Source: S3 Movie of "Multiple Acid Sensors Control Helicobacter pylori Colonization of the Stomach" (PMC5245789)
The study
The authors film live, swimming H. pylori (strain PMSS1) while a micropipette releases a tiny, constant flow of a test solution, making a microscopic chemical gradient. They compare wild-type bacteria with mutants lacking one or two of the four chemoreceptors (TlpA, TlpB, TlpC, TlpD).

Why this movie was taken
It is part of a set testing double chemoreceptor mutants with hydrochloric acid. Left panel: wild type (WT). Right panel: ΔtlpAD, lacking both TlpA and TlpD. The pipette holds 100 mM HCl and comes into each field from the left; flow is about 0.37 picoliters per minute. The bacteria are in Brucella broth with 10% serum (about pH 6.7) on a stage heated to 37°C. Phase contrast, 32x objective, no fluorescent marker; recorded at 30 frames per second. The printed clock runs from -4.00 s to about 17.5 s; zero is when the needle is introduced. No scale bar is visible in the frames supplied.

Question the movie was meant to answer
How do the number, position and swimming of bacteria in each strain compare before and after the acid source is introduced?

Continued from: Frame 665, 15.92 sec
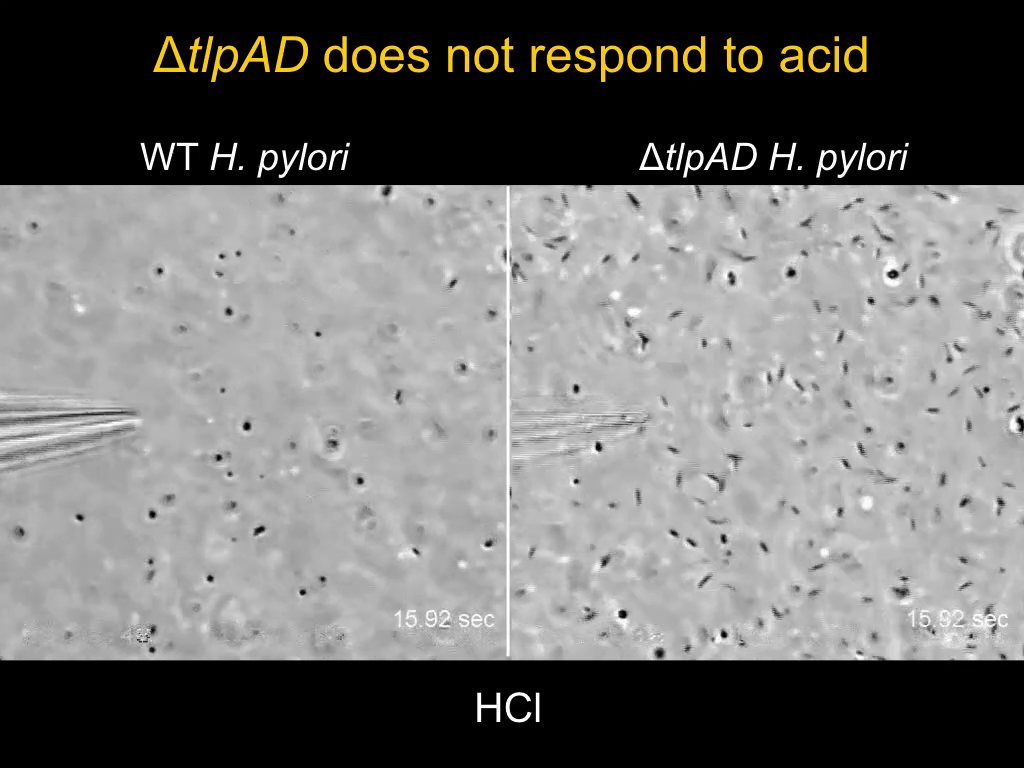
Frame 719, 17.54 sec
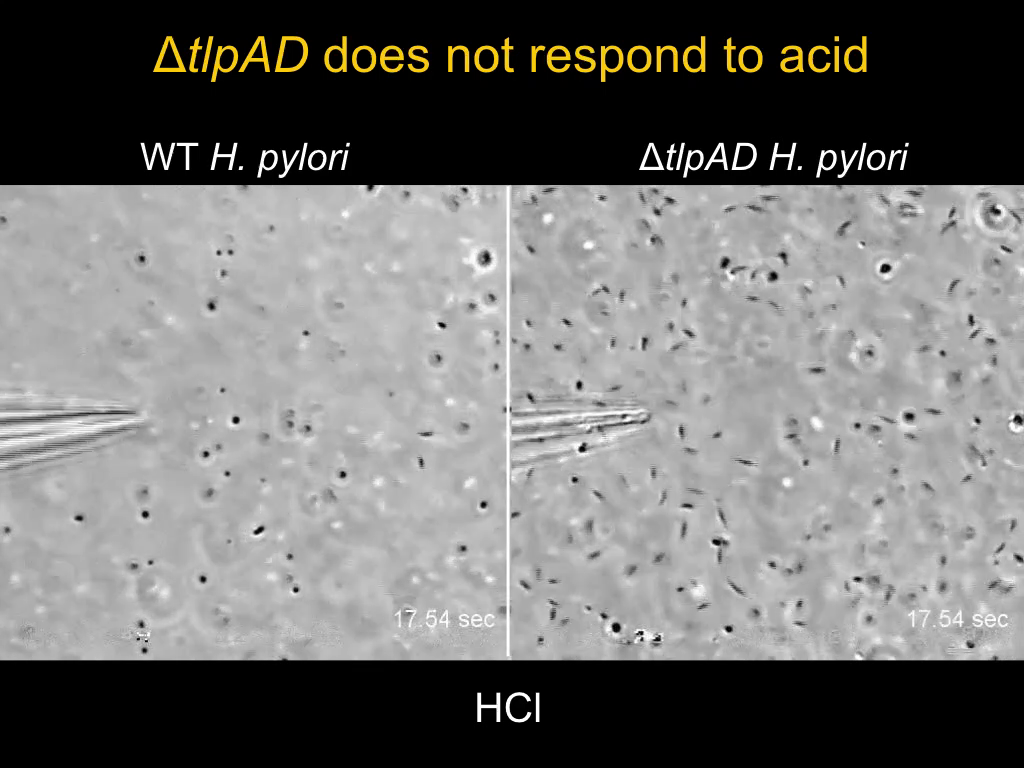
Wild-type cells are still keeping out of the acid at the end of the recording, while ΔtlpAD cells still swim through it. Only a couple of clear wild-type rods remain, on the far side from a sharp needle. Most leftover wild-type bodies slide a body length or so toward the needle side, while a few hold position and are probably stuck to a surface. A large haloed body also drifts in from the far edge, against the direction of escape.

ΔtlpAD rods reshuffle with mixed headings, at about their pre-acid speed. Several lie within a few body lengths of a sharply focused tip at 16.64 s, though the nearest are farther off by 17.54 s. The acid has therefore neither cleared nor broadly arrested them, but a thinner zone within about 35 µm of the tip persists.

TlpA, TlpD or both are probably needed to turn acid into a reversal bias. TlpB seems dispensable, because a companion movie shows ΔtlpB clearing 100 mM HCl, while ΔcheW, which lacks the receptor–kinase coupling protein, does not. From other work, TlpA has only a subtle part in acid sensing [PMC8406319], and TlpD matters in living cells although purified TlpD signalling complexes do not respond directly to pH [PMC6715182]. This movie cannot separate the two receptors, exclude a weak TlpB or TlpC response, or show that the mutant still responds to other chemicals.

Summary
*H. pylori* swims with polar flagella and, from other work, steers by biasing reversals: chemoreceptors control CheA, and CheY-P acts on the motors. From -4.00 s both strains swam at random through near-neutral broth at about 32–36 µm/s. The needles appeared at -0.76 s, moved, and settled by about -0.04 s without a visible response. Wild-type cells still surrounded their tip at 0.26 s, then swam outward at roughly 12 µm/s on average, thinned by 0.56–0.86 s, and left a nearly empty zone by 1.76 s. By 6.98 s most swimming rods had left even the far side, and they stayed away to 17.54 s. Compact bodies remained, most creeping toward the needle at a few micrometres per second, as before acid, so a current did not flush the swimmers out. ΔtlpAD rods remained abundant, with mixed headings and unchanged speed, including near the tip, though they stayed partly thinned within about 35 µm of it. Acid therefore did not broadly arrest them. Probably TlpA, TlpD or both convert rising acid into a changed reversal bias, and TlpB plus TlpC cannot replace them here.

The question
The movie answers number, position and swimming speed clearly, but reversals only poorly. Before acid (-4.00 to about -0.16 s), both strains were scattered with no shared heading. Afterwards, wild-type swimmers became few and lay mostly at the far side (1.76, 6.98, 17.54 s), whereas ΔtlpAD rods stayed numerous and spread throughout, some within a few body lengths of the tip (13.64, 16.64 s). Wild-type rods near the tip moved net outward from about 0.2 to 4.5 s; ΔtlpAD rods showed no clear change. Mutant cells kept swimming at about 35 µm/s, so immotility does not explain their staying. Cells could be followed for about half a second, giving too few reversals after acid to compare rates. The panel title says the mutant does not respond; the frames support no wild-type-like escape, but cannot exclude a weak response. One field per strain is shown. In a companion movie another wild-type field also cleared, more slowly, ΔtlpB cleared, and ΔcheW did not.

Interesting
1. Wild-type cells cleared broth roughly 100 µm from the source. With so small a flow into buffered broth, the distant pH change may be slight, suggesting high sensitivity; diffusion out of the pipette could deliver more acid. The clearing is fairly certain, its cause uncertain. Map pH with a ratiometric dye while tracking cells, with NaCl as control.

2. Compact bodies dominate the wild-type field after clearing. Similar bodies were present at -4.00 s, so many are probably coccoid or non-motile cells that cannot escape. Yet slow bodies in view roughly doubled in wild type and about tripled in ΔtlpAD within two to three seconds of acid. Acid may have arrested some cells in both strains, or the focus shift brought more into view. Moderately sure. Track bodies from before acid, use viability stain, and test recovery after removing acid.

3. ΔtlpAD cells 12–36 µm ahead of the tip stayed at roughly half to three-quarters of their pre-acid density from about 0.6 s to the end, with only momentary refilling. ΔcheW cells in the companion movie kept most of theirs at that distance. This could be weak TlpB or TlpC avoidance, local damage, or a focus effect; no outward swimming bias was found. Low confidence in the cause. Compare replicate density profiles and reversal rates with a receptorless mutant and a buffer-filled needle.

